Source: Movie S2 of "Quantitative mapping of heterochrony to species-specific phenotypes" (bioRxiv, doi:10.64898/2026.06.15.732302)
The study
The authors use single-cell transcriptomics and imaging to compare developmental timing in zebrafish (Danio rerio) and medaka (Oryzias latipes), at the level of whole embryos and of cell types.

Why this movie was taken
To film the notochord in living embryos. The notochord has inner vacuolated cells, which enlarge as their vacuoles expand, and an outer layer of smaller sheath cells. Left: Tg(jag1a::mNeonGreen) zebrafish, 12 to 30 hours post fertilisation (hpf). Right: Tg(desmog::eGFP) medaka, 34 to 74 hpf. Both start at about the 6-somite stage. Fluorescence is shown in grey; the paper does not spell out which cells each reporter labels. Embryos were anaesthetised, mounted in agarose and imaged by confocal microscopy at 27 °C. For analysis, stacks were averaged in Z, drift-corrected and contrast-enhanced; the movie appears to be processed this way. Each panel has its own clock (h:min:s, apparently hpf). Playback is 43 min per second (left) and 95 min per second (right), so both last equally long. Scale bars 50 µm. Frame interval not stated.

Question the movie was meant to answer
How do the notochord cells change in size and shape over time in each species, and how do the two compare?

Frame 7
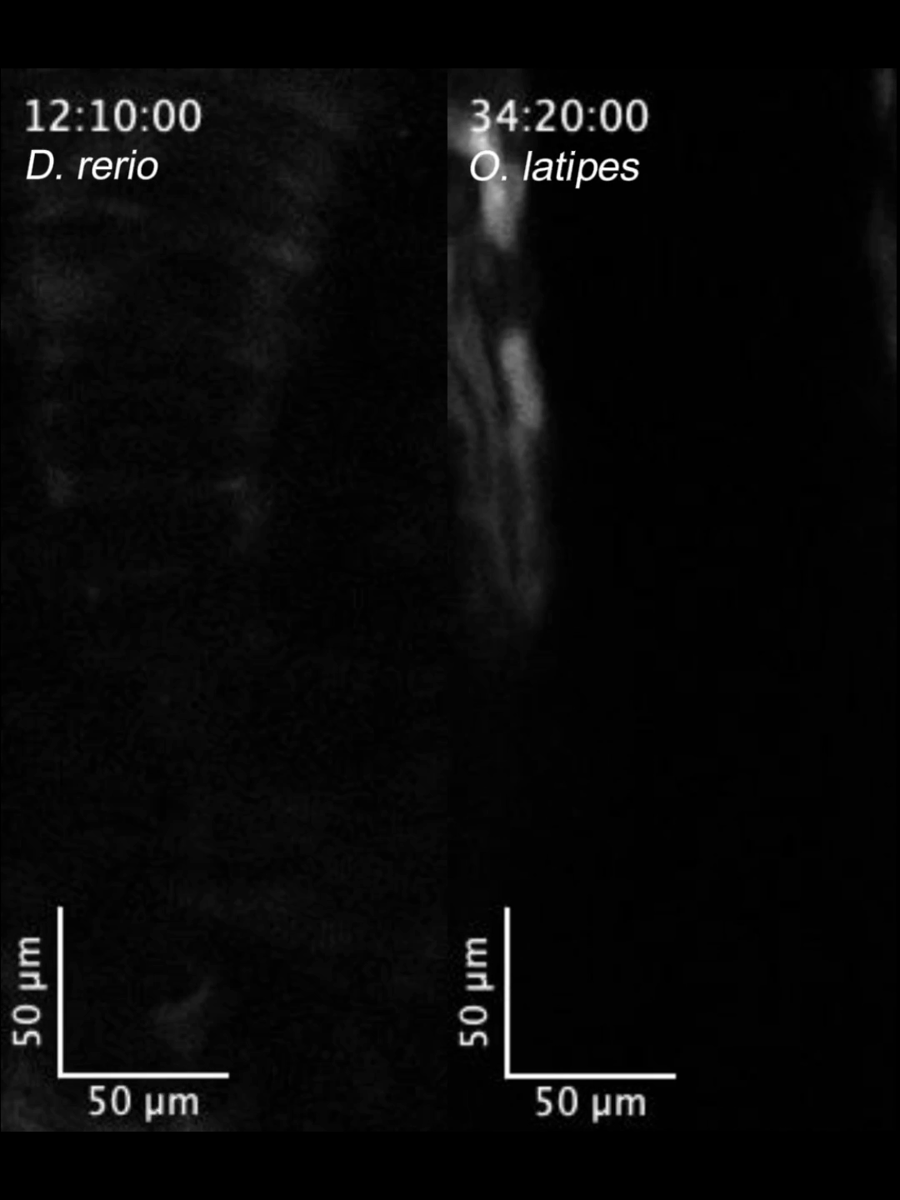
The notochord is the embryo's midline rod, and in fish it develops from a column of flat, stacked precursor cells. Inner cells build large fluid-filled vacuoles, while a thin outer layer becomes sheath cells that secrete a tough surrounding matrix. Swelling against that sheath turns the rod into a stiff hydrostatic skeleton that helps lengthen and straighten the body axis. In zebrafish, other work shows that cells receiving Jag1–Notch signals become sheath, whereas the jag1a-reporter-positive discs that send them become vacuolated (PMC9170247); in medaka, desmogon is a desmosomal cadherin reported in vacuolated cells. Bright discs in the zebrafish notochord are therefore probably future vacuolated cells, although neither reporter need be confined to the notochord. The movie asks how cell size and shape change from a matched stage of about six somites in a fast and a slow developer.

Both embryos appear to be before visible vacuolation: no large rounded compartments can be made out. In zebrafish, jag1a reporter is barely detectable, with weak flanking signal and faint transverse bands that could be stacked cells or neighbouring tissue, so reporter protein has probably only begun to accumulate. In medaka, desmog reporter already fills some narrow, elongated cells, brighter in a few than in neighbours. They form a band on one side of a wide dark zone, with a faint counterpart on the other side, so they may flank the notochord rather than belong to it. Their signal fades out partway along, either because differentiation is staggered along the axis or because the tissue leaves the imaged volume. Brightness cannot be compared between the two different reporters.

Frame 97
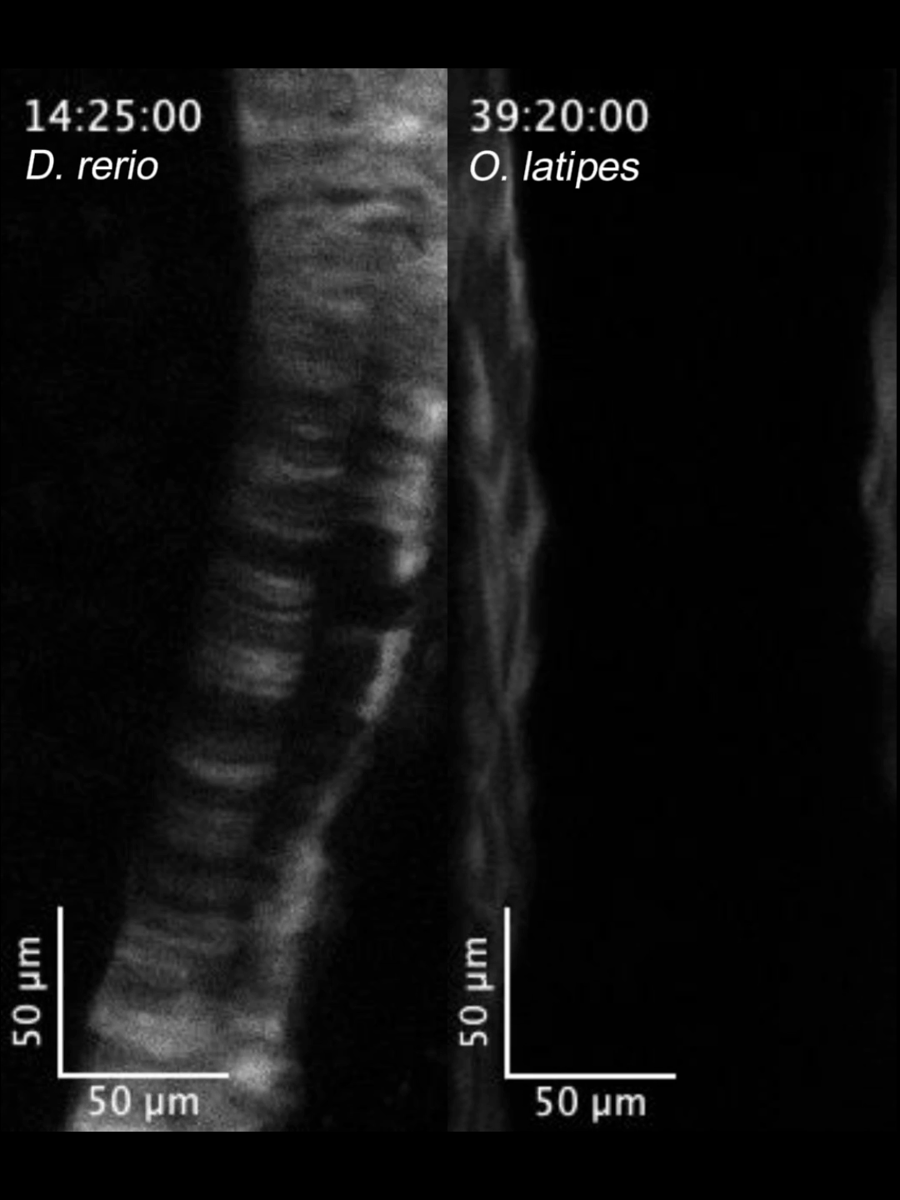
The zebrafish notochord is resolving into a narrow stack of flat cells and separating from the tissue beside it while jag1a reporter builds up steadily. The faint transverse bands of the last note now look like "stack of coins" cells, each thin along the axis and wide across it. At about 13:10 a thin bright strip ran close along their edge; by 14:00 a dark gap has opened between discs and strip in the middle of the column. The strip could be a neighbouring midline tissue; future sheath is less likely, because sheath precursors should be low in jag1a. Uneven brightness among the discs suggests that neighbours express jag1a at different levels, as in the Notch-based lateral inhibition reported in this tissue (PMC9170247), with dim discs the likelier future sheath cells.

In medaka, desmog reporter outlines interwoven spindle-shaped cells much farther along the axis. The outline comes and goes over the whole band between successive time points, with an abrupt extension at about 39:00, so shifts in imaged depth explain much of this, on top of any slower spread of expression. These cells lie along the axis rather than as discs, in two bands on either side of a wide dark zone, so they probably flank the notochord. No reporter is visible between them.

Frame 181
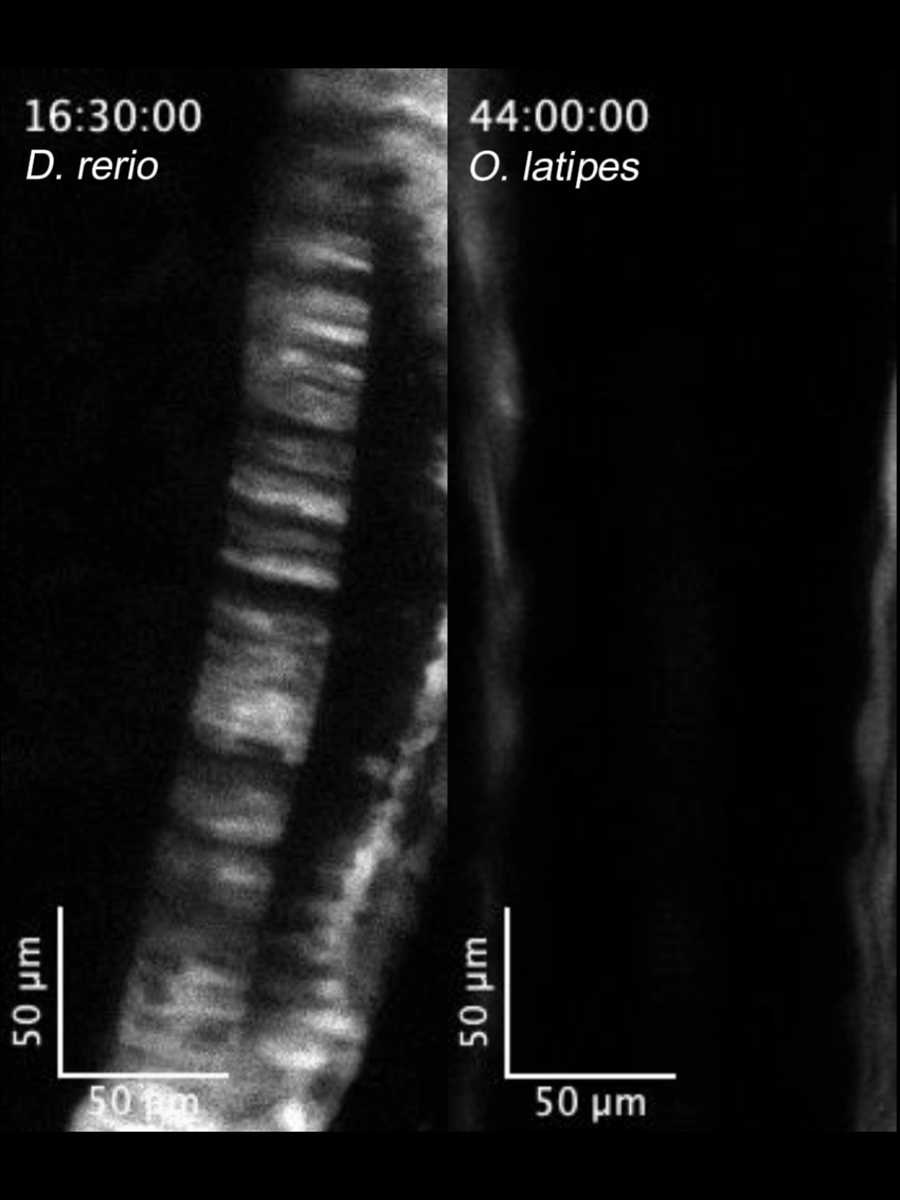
The zebrafish notochord now stands out as a sharp-edged column of flat discs with jag1a reporter accumulating in them, but most cells still look like precursors. Clear disc outlines extend from the middle of the column toward the upper part, and the column widens modestly, from about 32 to 36 µm, though sharper edges may exaggerate this. The same bright discs stay bright beside dim ones, so jag1a levels probably differ stably between cells, fitting but not proving Notch-based sorting. Small dark notches within some discs could be early vacuoles or unlabelled neighbours. The bright strip lies across a widening dark gap and grows finger-like projections toward the notochord, which supports a neighbouring midline tissue rather than sheath.

In medaka, the spindle cells still flank a dark zone over 100 µm wide. Inside it a barely detectable central haze appears, which could be the notochord starting to express desmog; swelling cannot yet be judged.

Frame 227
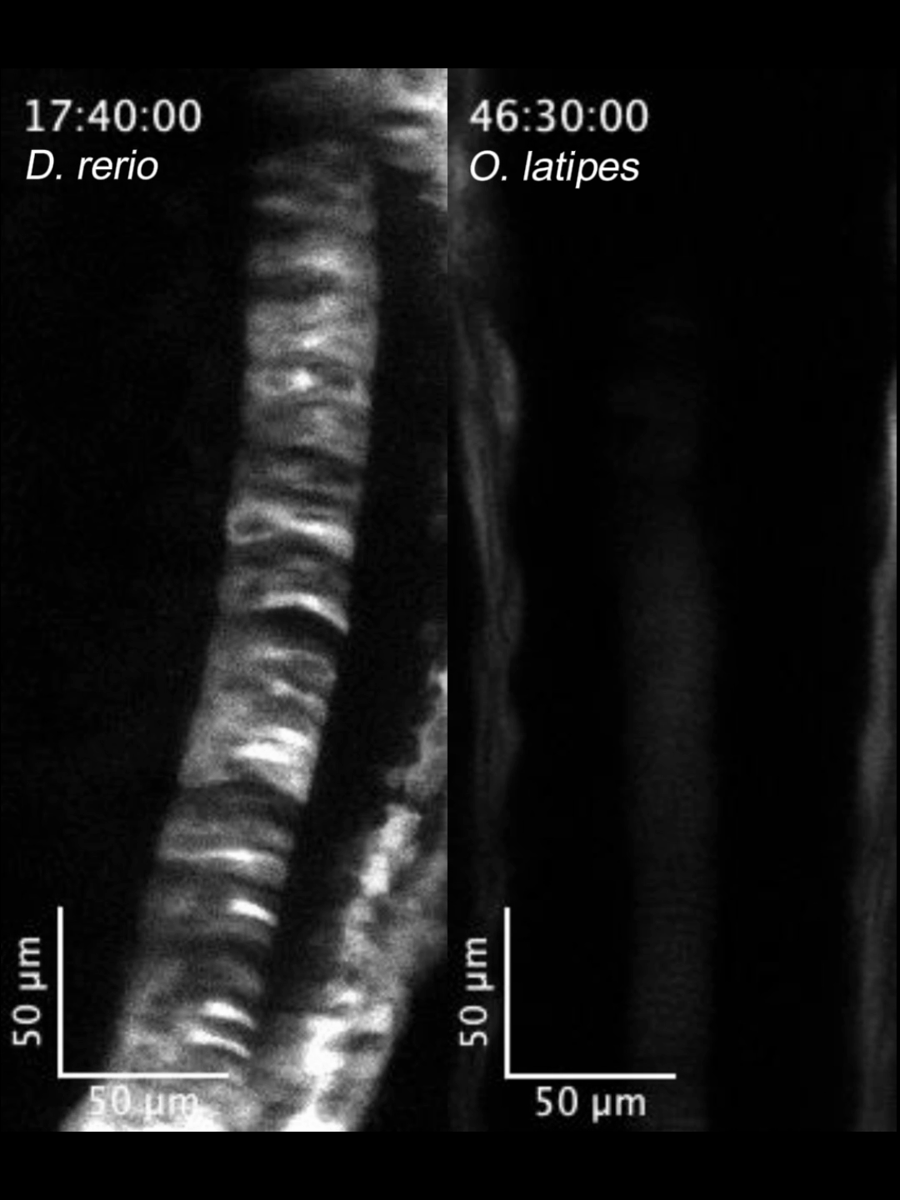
The zebrafish notochord cells are losing their flat, coin-like shape, probably as the first vacuoles begin to swell inside them. Several discs bow into arcs. In one upper disc, two small dark pockets open from about 17:25 on either side of a bright spot, inside a continuous rim of jag1a reporter, and a dark pocket at the column's edge is enclosed by a closed loop. Such pockets within bright cells are better vacuole candidates than the dark spaces between discs, which could simply be cells low in jag1a. Elsewhere the signal sharpens into thin, bright crescents, as if less inflated cells or remaining cytoplasm were being squeezed between expanding neighbours. The column widens to about 39 µm, while landmark discs spread apart by only 2–3%, so cell shape is changing with little lengthening.

In medaka, the central haze has brightened gradually into a continuous rod about 25 µm wide, almost certainly the notochord turning on desmog. This strengthens the view that the flanking spindle cells are a different tissue. Faint cross-banding may mark stacked cells, but no vacuoles are resolved.

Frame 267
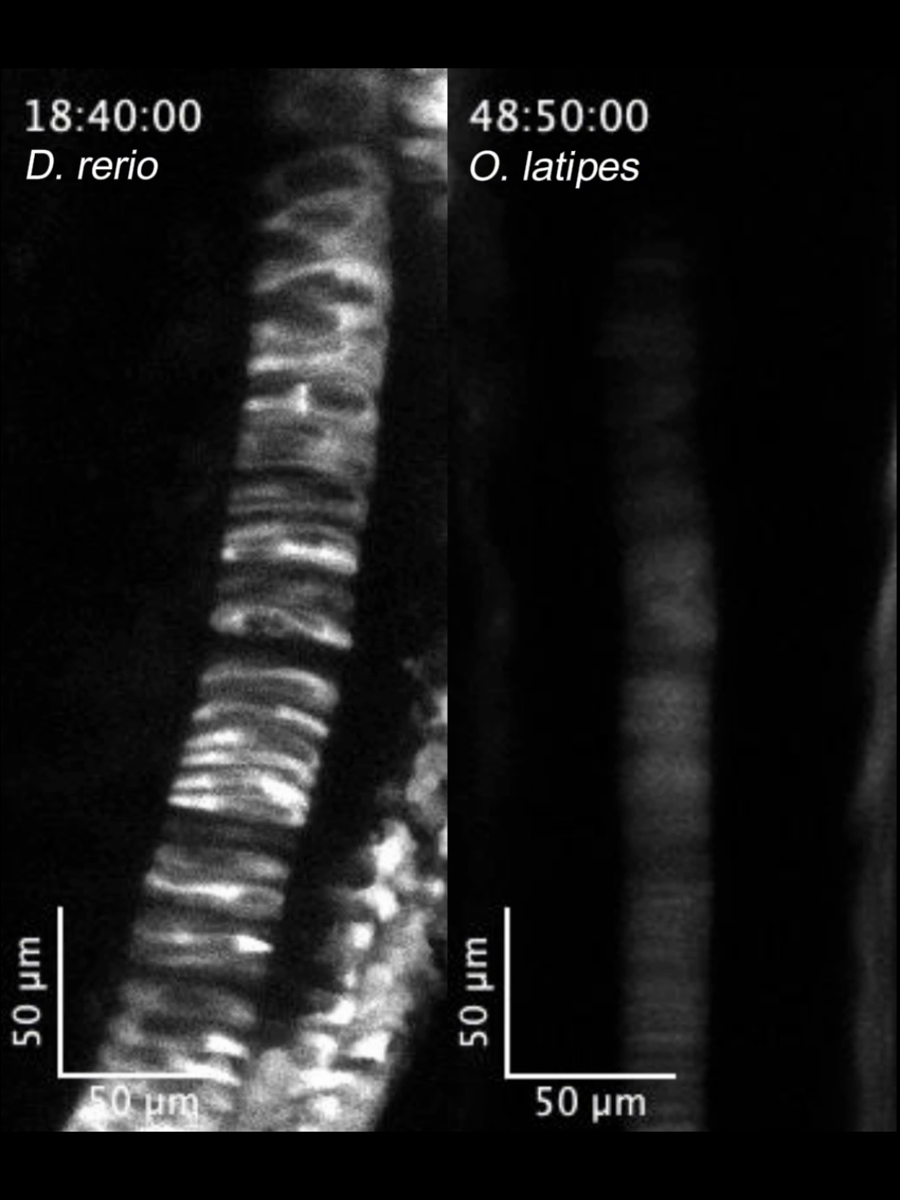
The zebrafish notochord is now inflating unevenly along its length. Toward the upper end, jag1a reporter surrounds several oval dark pockets, the largest roughly 25 µm across the column and 10 µm along it, probably vacuoles pressing cytoplasm to the cell edge. Farther down, the cells are still flat. Streaks there that reached only partway across become about five thin discs spanning nearly the full width, as if cells were finishing their intercalation, though a focus shift could contribute. The gradient suggests that maturation starts at one end and spreads, as the head-to-tail order in other zebrafish work would predict (PMC8327291). The looped pocket at the edge flattened into an ordinary disc, so it was weak evidence for a vacuole, whereas the paired pockets around the bright spot persist and enlarge. The column widens to about 42 µm and disc spacing grows by about 3%, so the rod is expanding slowly in both directions.

In medaka, desmog reporter keeps rising, and the rod breaks into brighter and dimmer blocks with finer cross-bands, suggesting stacked cells with unequal expression. Its width stays near 26 µm, and no vacuoles are resolved.

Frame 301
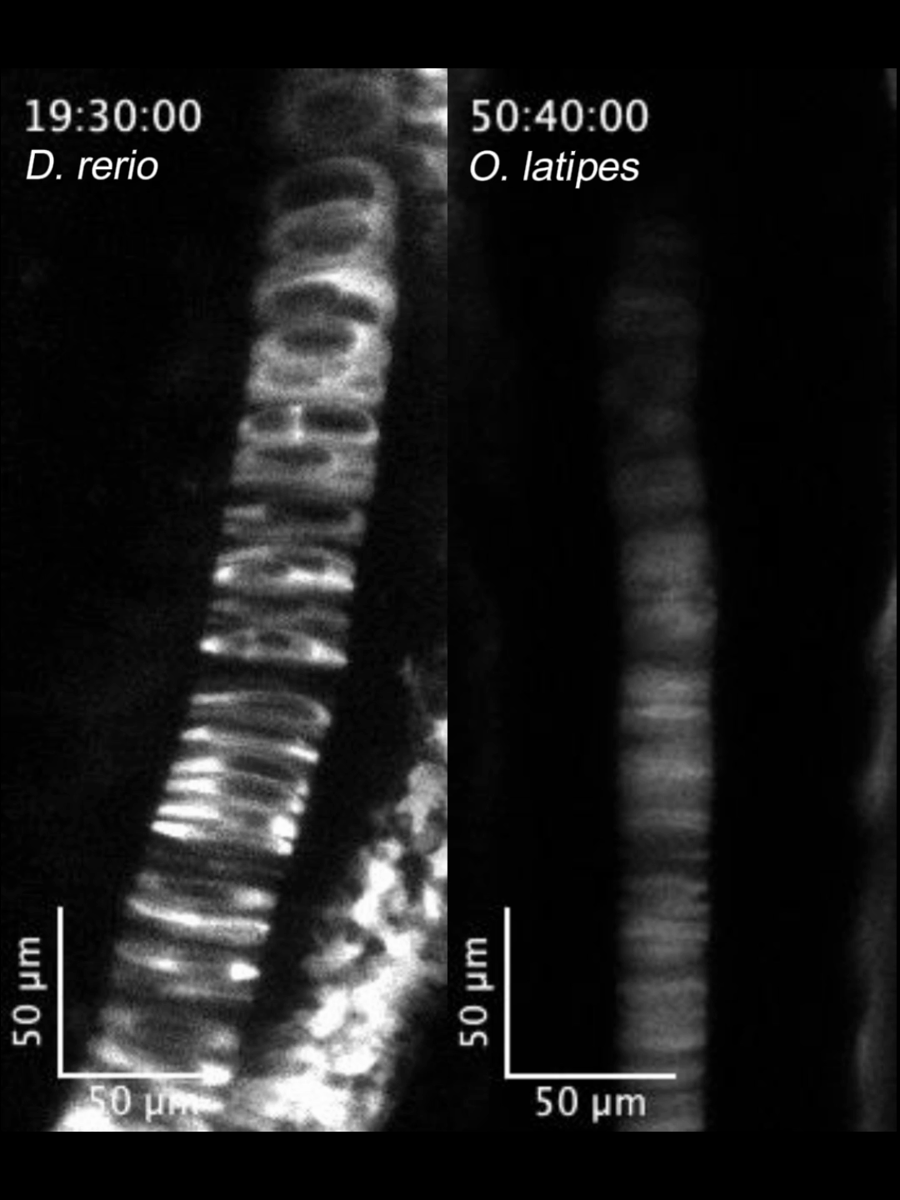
Vacuole growth in the zebrafish notochord is progressing down the column while the overall rod hardly changes size. Toward the upper end, blurred pockets have become smooth, dark ovals with continuous rims of jag1a reporter, the largest about 28 by 11 µm. A new oval opens in a cell that was nearly uniform, just below a pair of pockets divided by a bright septum. That pair could be two vacuoles in one cell or two neighbouring cells. Farther down, two bright discs contain several small dark spots, possibly early vacuoles, and other discs dim centrally while their ends stay bright. Cytoplasm is probably being pushed aside. Landmark discs keep nearly the same spacing, so expansion still mainly redistributes cytoplasm within cells rather than lengthening the column.

In medaka, desmog reporter rises further and the cross-bands sharpen into thin lines and blocks that vary in brightness, strengthening the stacked-cell reading. The rod stays near 27 µm wide, with no resolved vacuoles, so reporter expression precedes visible swelling.

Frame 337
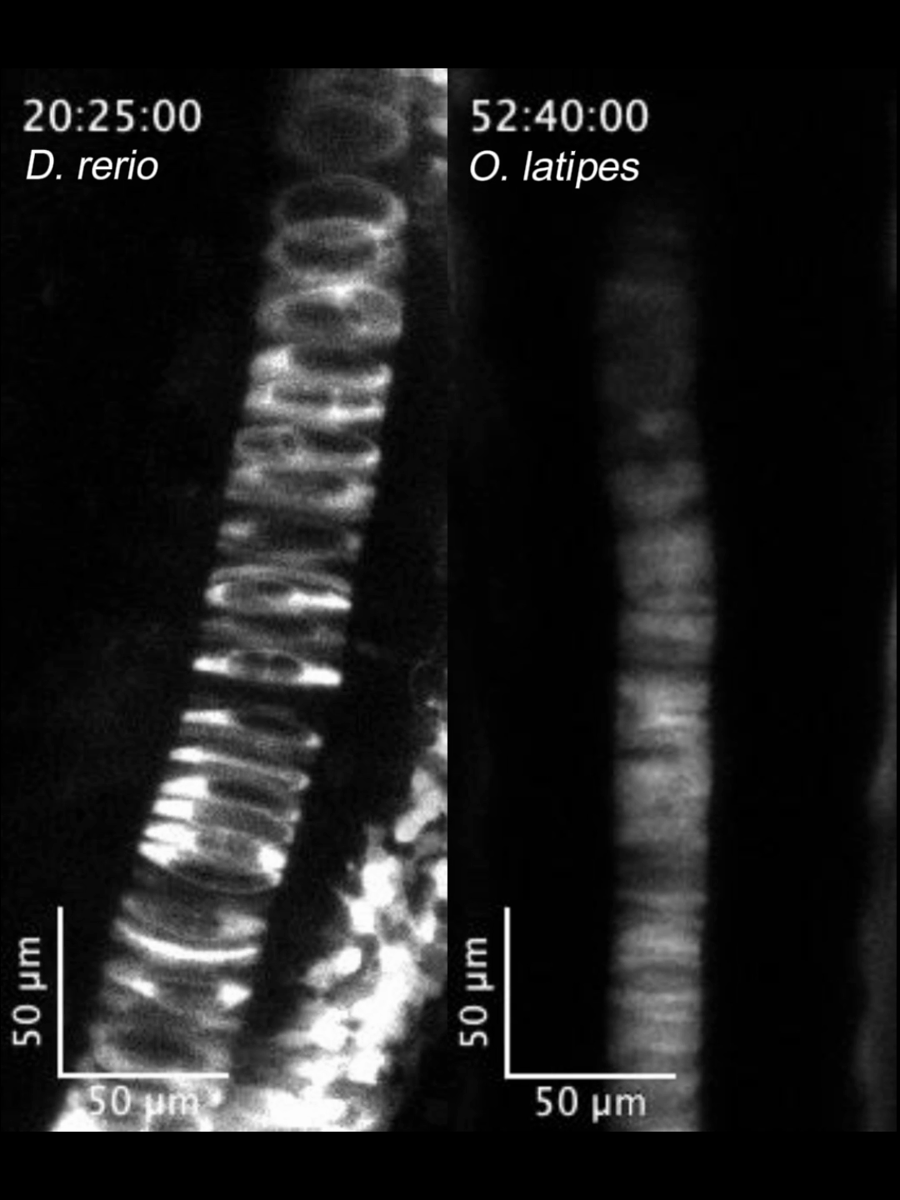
Vacuolation in the zebrafish notochord has now reached the middle and lower column, and swelling cells are deforming their neighbours. In a dim stretch between bright discs, a cell gains a thin, convex rim, and the bright disc below it sharpens into a downward-bowed arc, suggesting that pressure from above squeezes it. Those bright discs move a few micrometres apart, and landmarks along the column separate by about 2%, so slow lengthening continues. Just above, several discs clear over part of their width while jag1a reporter packs into wedges at one edge, probably cytoplasm displaced by off-centre vacuoles. In another disc, small dark spots give way to two larger compartments with a thin septum, consistent with vacuole growth or fusion. Toward the upper end, some cells round up with thin rims, but one prominent oval flattens, so shape change is not uniform. Overall width creeps up to about 44 µm.

In medaka, the desmog bands rearrange and brighten slightly, but the rod stays near 27 µm wide without resolved vacuoles.

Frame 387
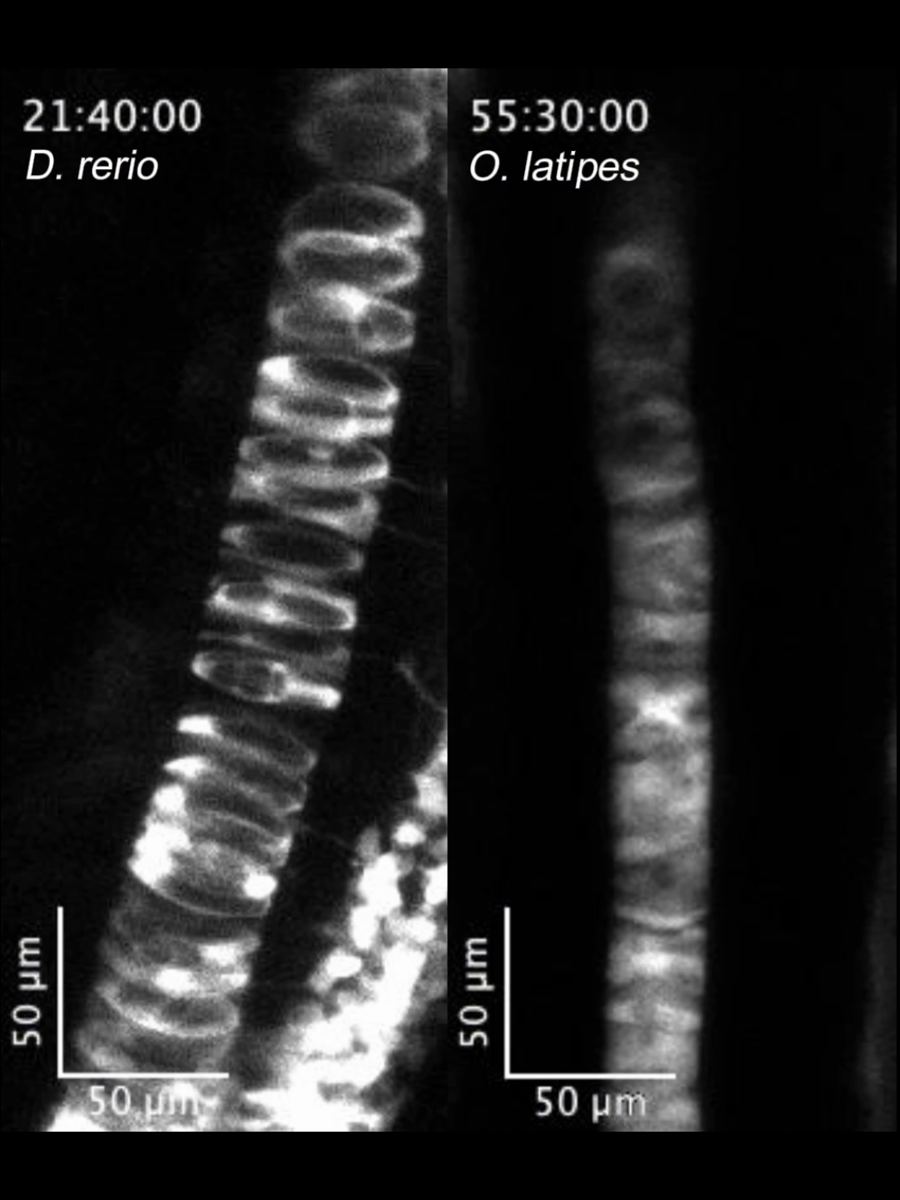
Medaka notochord cells are now beginning to vacuolate, about 19 h into their recording, while many zebrafish cells are already well inflated. In the upper medaka rod, a dark pocket opens beneath a bright arc of desmog reporter at about 53:10–53:30; roughly 40 µm above it, nearer the end of the rod, a second, round pocket about 10 µm across is ringed by about 54:50. These are probably first vacuoles, although the rising signal may also make them easier to see. Lower down, flat bands bend into arcs and a bright X-shaped junction forms, as if cytoplasm is being pinched between rounding cells. The rod reaches about 29 µm in width, and landmarks about 157 µm apart separate by some 8 µm, so it starts to lengthen as these pockets appear.

In zebrafish, the septum-divided disc deepens into a lens with a plug of jag1a reporter at one end while thin internal walls persist, so several compartments are growing side by side. Edge wedges below it merge into a bulky mass, probably displaced cytoplasm. The bright arc farther down breaks into patches, and the cells just above it spread several micrometres along the axis. Landmarks along the column separate by about 3% and width reaches about 46 µm.

